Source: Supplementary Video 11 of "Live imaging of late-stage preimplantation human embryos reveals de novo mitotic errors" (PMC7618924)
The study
The authors electroporate H2B-mCherry mRNA into donated human blastocysts (and mouse embryos) to label chromosomes, film them by light-sheet microscopy for up to about 2 days, and segment and track labelled nuclei with a customised StarDist-3D network, optimal-transport tracking and manual correction. They study cell division and the positions of cells over time.

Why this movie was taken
It belongs to the tracking of labelled cells in human blastocysts, apparently in the embryo called human embryo 1 (inferred from the text). It shows computed segmentations, not raw fluorescence: each blob is a segmented nucleus. Labelling is mosaic, so unlabelled cells are not seen. Blue: segmented nuclei; red: one daughter cell the authors singled out to follow, not a separate marker. Single panel. Images were generally taken every 15 min; the interval in this clip is not stated, and many frames are repeats (about 26 distinct of 110). No clock or scale bar is visible.

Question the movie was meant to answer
Where is the marked cell relative to the other nuclei, and does its position change over time?

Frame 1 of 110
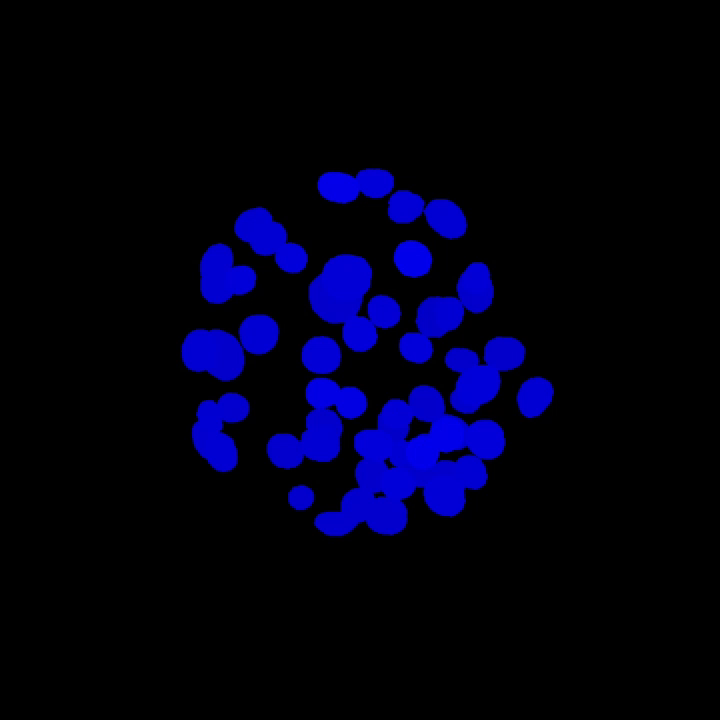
This is a human blastocyst: an outer epithelium, the trophectoderm, surrounds a fluid-filled cavity, with the inner cell mass attached to one side of its wall. In other work, trophectoderm cells pump ions inward, water follows, and tight junctions hold the fluid, so the shell stays inflated. The outer cells will form placental tissue, while the inner cells give rise to epiblast and hypoblast. Position therefore bears on fate, and a division can in principle place a daughter in either compartment; the experiment will follow one daughter to see where it sits and whether it moves.

Roughly fifty nuclei can be told apart, and the authors track about sixty at this moment (lineage tree of the same embryo, Supplementary Video 7); cells without H2B-mCherry are invisible. They spread over a rounded outline with wide gaps, as expected for a thin wall around a cavity. On one side the nuclei crowd and overlap. The inner cell mass could lie there, but the lineage tree classes every tracked cell at this time as trophectoderm, so these are more likely wall cells stacked in projection, with inner cells mostly unlabelled. Most nuclei are smooth and rounded, which suggests interphase, though segmentation hides chromatin texture. No cell is marked yet.

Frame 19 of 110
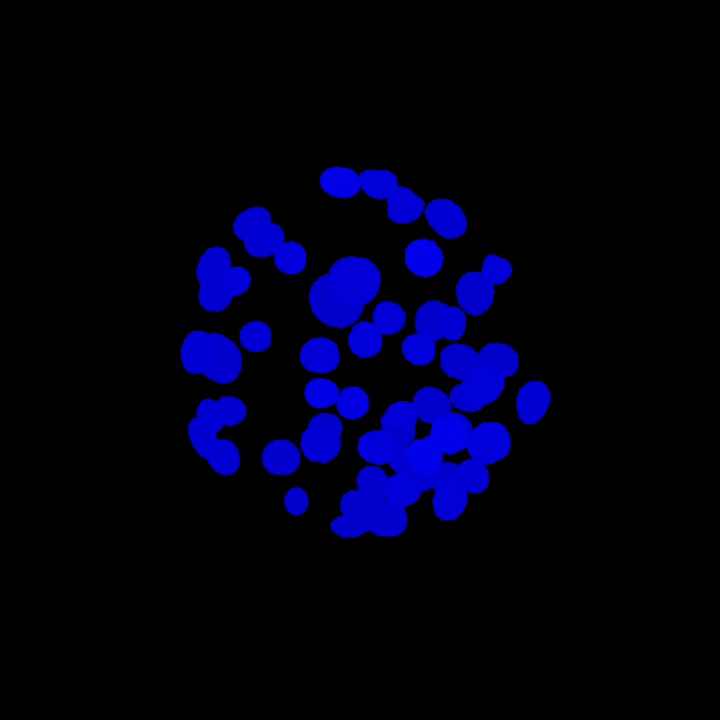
The embryo largely holds its arrangement over what is a single imaging step, about 15 min, while individual nuclei make small adjustments. No nucleus splits in two and no cell is marked yet. Near the wall, a small nucleus that overlapped a larger one shifts outward until it stands clear. Both belong to the earlier arrangement, so this is separation of neighbours in projection, not a division.

Two cells seem to be preparing to divide. One isolated nucleus near the opposite wall shrinks by almost half in outline, and a nucleus at the outer edge of the crowded group narrows from round to oblong. The raw H2B-mCherry signal of the same embryo at this step turns mottled at both places, which favours chromatin condensing for mitosis over a re-drawn boundary.

The large central pair and several nuclei beside it shift together, while much of the rim barely moves. Cells joined in an epithelium tend to be carried together, but slight rotation of the whole embryo would also move the nuclei facing the viewer more than those at the edge, so active migration need not be involved.

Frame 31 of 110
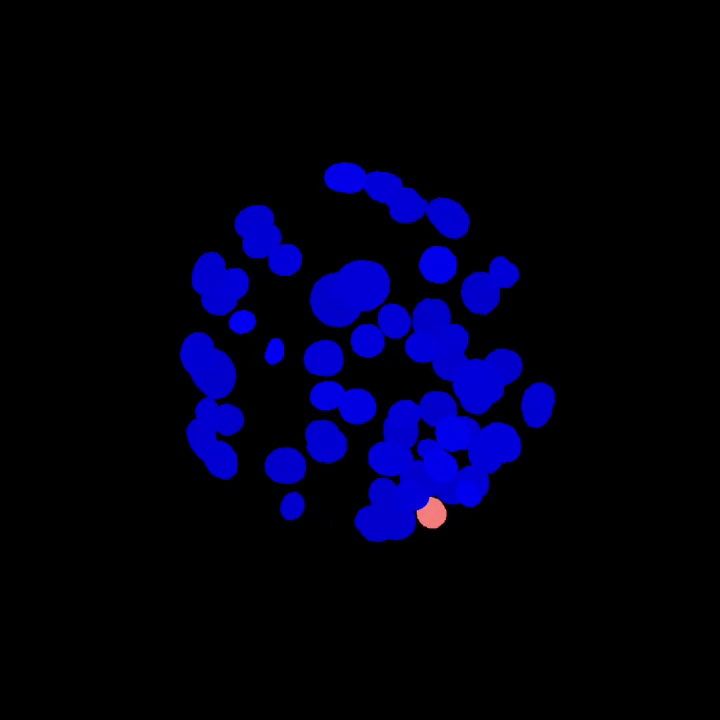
Two cells divide within about 30 min, and one division produces the daughter the authors follow. The oblong nucleus at the outer edge of the crowded group narrows to a point, and the raw H2B-mCherry signal of the same embryo there condenses into a bright bar, as a metaphase plate seen edge-on would. One step later it is replaced by two smaller nuclei on either side of its former position: the marked daughter and its small round sister. Mitosis halves the chromatin, so newborn nuclei start small and enlarge as they decondense. The pair separates roughly along the embryo's outline, and both stay near that edge, as expected if the spindle lay in the plane of the wall. Such a division tends to keep both daughters in the outer layer, and the authors' lineage tree classes the mother and both newborn daughters as trophectoderm, from position rather than from a marker in this movie.

On the opposite side, the isolated nucleus that had shrunk gives way to two small ovals flanking its old place, a second division; the earlier shrinkage probably reflected chromatin condensing for mitosis. Most other nuclei only drift slightly, so these divisions occur without wider rearrangement.

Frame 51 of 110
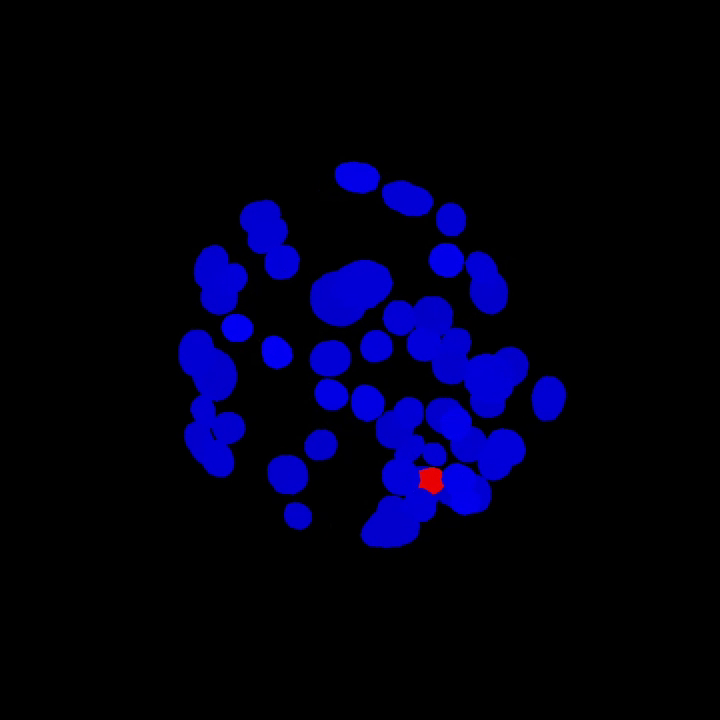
The marked daughter leaves the outer edge and moves inward by about one nuclear diameter, ending among the crowded nuclei roughly 30 min after it appeared. It first stretches toward the interior while still at the edge, then in one 15 min step jumps inward and looks compact and angular between neighbours. The raw H2B-mCherry signal at the same moment also shows an elongated nucleus, so the stretch probably is real deformation, as if it were being pulled or squeezed inward; overlap could still carve the angular shape. Nearby edge nuclei shift slightly outward instead, so whole-embryo rotation alone explains this poorly. The authors' lineage tree of this embryo reclassifies the daughter from trophectoderm to inner cell at this step, which favours true internalisation over travel along the near or far wall. In early mouse embryos, actomyosin forces drive most internalisation by apical constriction (PMC10226985); something similar, or simple crowding, may act here. The move overturns my earlier expectation that both daughters would remain outside.

Its sister stays near the edge, though overlap partly hides it. Across the embryo, both nuclei of the other newborn pair enlarge, consistent with chromatin decondensing after mitosis and supporting that division.

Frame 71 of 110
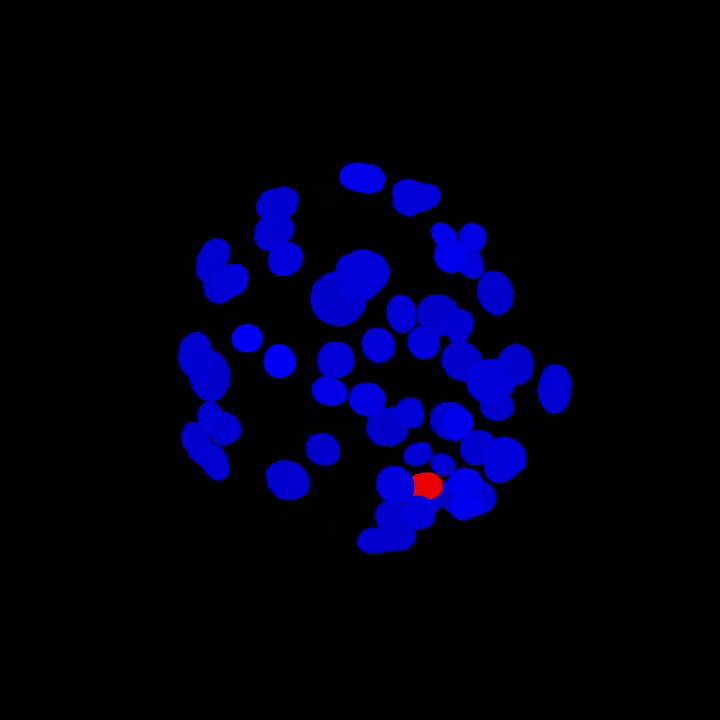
The marked daughter has largely settled among the crowded nuclei: its rapid inward move stops, and it keeps the same neighbours with only a slight shift. Its visible outline goes from angular to a crescent cut off by the adjacent nucleus, then to a larger rounded shape, so the angular form was probably overlap. The enlargement fits chromatin decondensing after birth, though better exposure could also explain it. Staying put suggests a stable position. Depth is hidden here, but the authors' lineage tree keeps it classed as an inner cell.

Across the embryo, late in the interval, a round edge nucleus is replaced by two small nuclei flanking its old place, another division along the wall, recorded in the same lineage tree. It happens far from the marked cell, so divisions appear scattered rather than confined to the crowded side.

A small isolated edge nucleus disappears from the segmentation. The cell is not lost: the raw H2B-mCherry signal of the same embryo still shows a small, bright, uneven nucleus there, so the segmentation missed it. Its compact brightness could mean unhealthy, condensed chromatin. Segmented outlines would not show apoptotic fragments in any case.

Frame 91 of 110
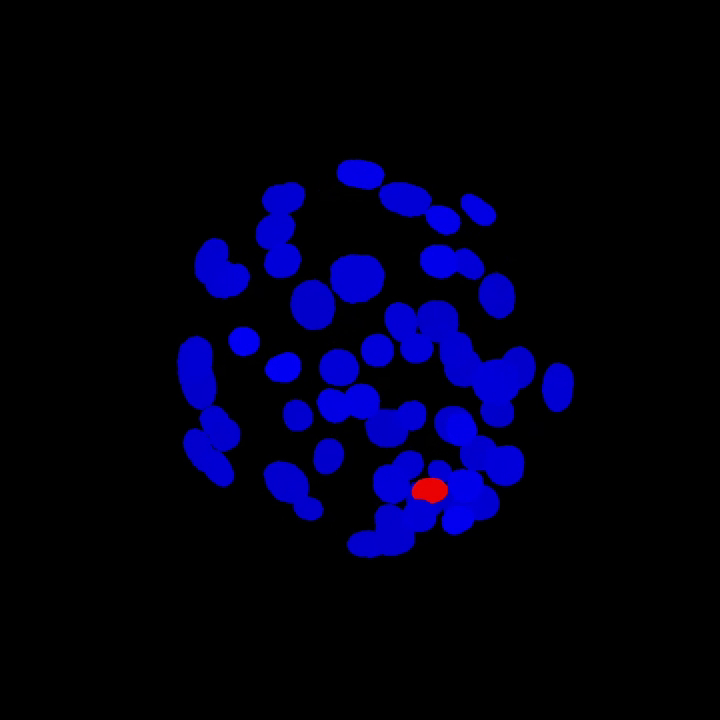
The marked daughter keeps its place among the crowded nuclei: it shifts only a fraction of its diameter, much like its neighbours, while its outline becomes a fuller oval as overlap lessens. A second quiet interval supports a stable position after the earlier inward move, and the authors' lineage tree still classes it as an inner cell, although depth cannot be read here. Its sister emerges more clearly at the outer edge, so the two daughters now occupy different positions.

Across the embryo, the recently divided pair moves outward, clear of the nuclei it overlapped, then enlarges slightly and lies flatter along the rim. That fits daughters re-expanding their chromatin and spreading back into the trophectoderm wall, the opposite direction from the marked cell.

The large central pair, long overlapping, separates late, and one partner's outline shrinks. Neither splits, so this is drift or re-drawn boundaries.

Two small nuclei also appear, one at the edge, one further inside. The edge one returns where the earlier nucleus was missed, so that cell did not die. The inner one has no adjacent parent that halves, and the lineage tree records no division at this time, so recovered segmentation is the likelier reading.

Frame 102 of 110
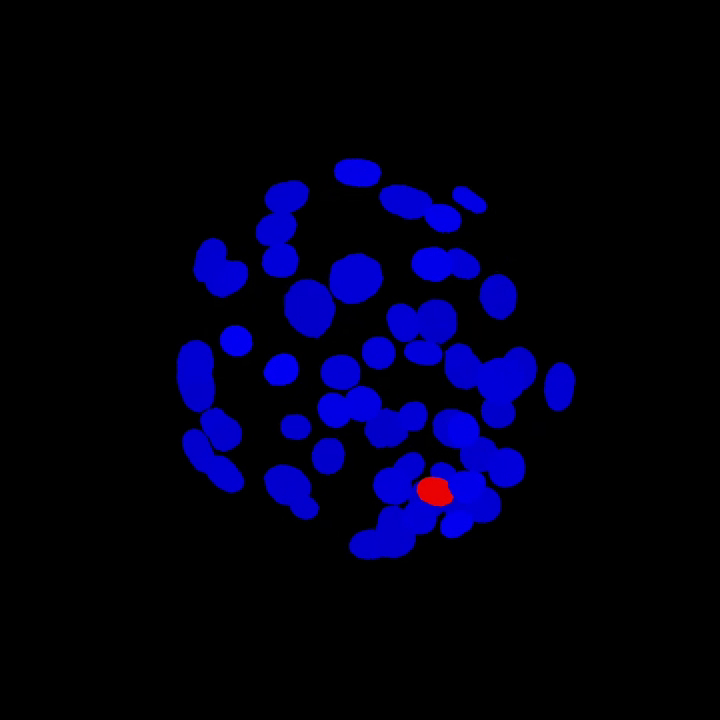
The marked daughter holds its place among the crowded nuclei for a third interval. It shifts by roughly a sixth of its diameter and keeps the same neighbours, so its earlier inward move looks like a single relocation followed by residence. Its outline is now notched by the nucleus beside it rather than by the one below, suggesting slight changes in relative depth or viewing angle. This projection cannot show depth, but the authors' lineage tree still places it inside.

Elsewhere, two elongated nuclei on the far rim draw slightly apart along the wall, consistent with trophectoderm cells spreading within their layer. The central partner that shrank now enlarges again, which favours re-drawn boundaries over chromatin condensation.

A round nucleus near the centre becomes a flattened oval, and its faint raw signal flattens too, so this is probably tilt or a change of shape. A mitotic plate seen edge-on could look like this, but it has not split, and the lineage tree records no division at this time. Beside the crowded region, two overlapping outlines become one; concealment or a missed segmentation could explain the loss. Segmented outlines would not show apoptotic fragments, but the lineage tree records no death at this time.

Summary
The human blastocyst keeps a fluid-filled cavity inside a sealed trophectoderm wall, with the inner cell mass on one side. In other work, ion pumping and tight junctions maintain it. Here roughly fifty to sixty labelled nuclei lie in a rounded outline with one crowded region; the authors' lineage tree of the same embryo (Supplementary Video 7) traces all of them to trophectoderm, so the crowd is probably stacked wall cells rather than a labelled inner cell mass. Up to frame 19 nuclei mostly make small shifts while two shrink or narrow, probably preparing for mitosis. By frame 31 both have divided, one at the outer edge of the crowded group, giving the marked daughter and its sister. By frame 51 the marked daughter lies about one nuclear diameter further inward. Through frames 71, 91 and 102 it stays among the same neighbours, while its outline becomes fuller, consistent with chromatin decondensing after mitosis and with less overlap. Elsewhere, the other newborn pair enlarges, a third division occurs by frame 71, and rim nuclei spread along the wall. The clip holds only eleven distinct images. They match consecutive steps of the lineage movie, whose time axis gives about 15 min each, so it covers about 2.5 h, roughly 17.5 to 20 h into that recording.

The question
In projection the movie answers this. The marked daughter first appears at the outer edge of the crowded group (frame 31), stretches inward (by frame 41), moves inward by frame 51, about 30 min after it appeared, and stays there (frames 71, 91 and 102), shifting slightly back outward along with some neighbours as the labelled outline grows. Its position therefore changes once, early, then nearly stabilises. Depth is hidden here, so travel along the wall could look similar. However, the lineage tree has one branch that starts as trophectoderm and becomes an inner cell, and its timing matches the marked daughter's birth and inward move, which supports internalisation of an outer-born cell. The daughter's molecular fate remains unknown because there is no lineage marker.

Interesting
1. The sisters take different positions. They flank their parent along the edge at frame 31, but by frame 102 the sister lies at the outer edge and the marked daughter further in. Supplementary Video 10 shows the same order in a human embryo: both daughters start in the wall, then one moves inside. So position may be settled after division, perhaps through differences in polarity or tension, rather than by spindle angle alone. Confidence is fairly high for the positions, low for the cause; test with a membrane label, staining for GATA3, NANOG and apical aPKC, and inhibition of contractility.

2. The labelled outline widens and lengthens by roughly 7–9% between frames 1 and 102, about 2.5 h, and some rim nuclei flatten. The cavity may be swelling and stretching the trophectoderm. Confidence is moderate for the growth, low for its cause, since rotation contributes; measure 3D cavity volume and inhibit Na⁺/K⁺-ATPase with ouabain.

3. Two central nuclei stay much larger than most others and do not divide in this clip. The raw fluorescence of the same embryo also shows them large, so segmentation alone is unlikely to explain it. They could be polyploid, or flattened trophectoderm nuclei seen face-on. Confidence is low; measure DNA content and nuclear volume in 3D.

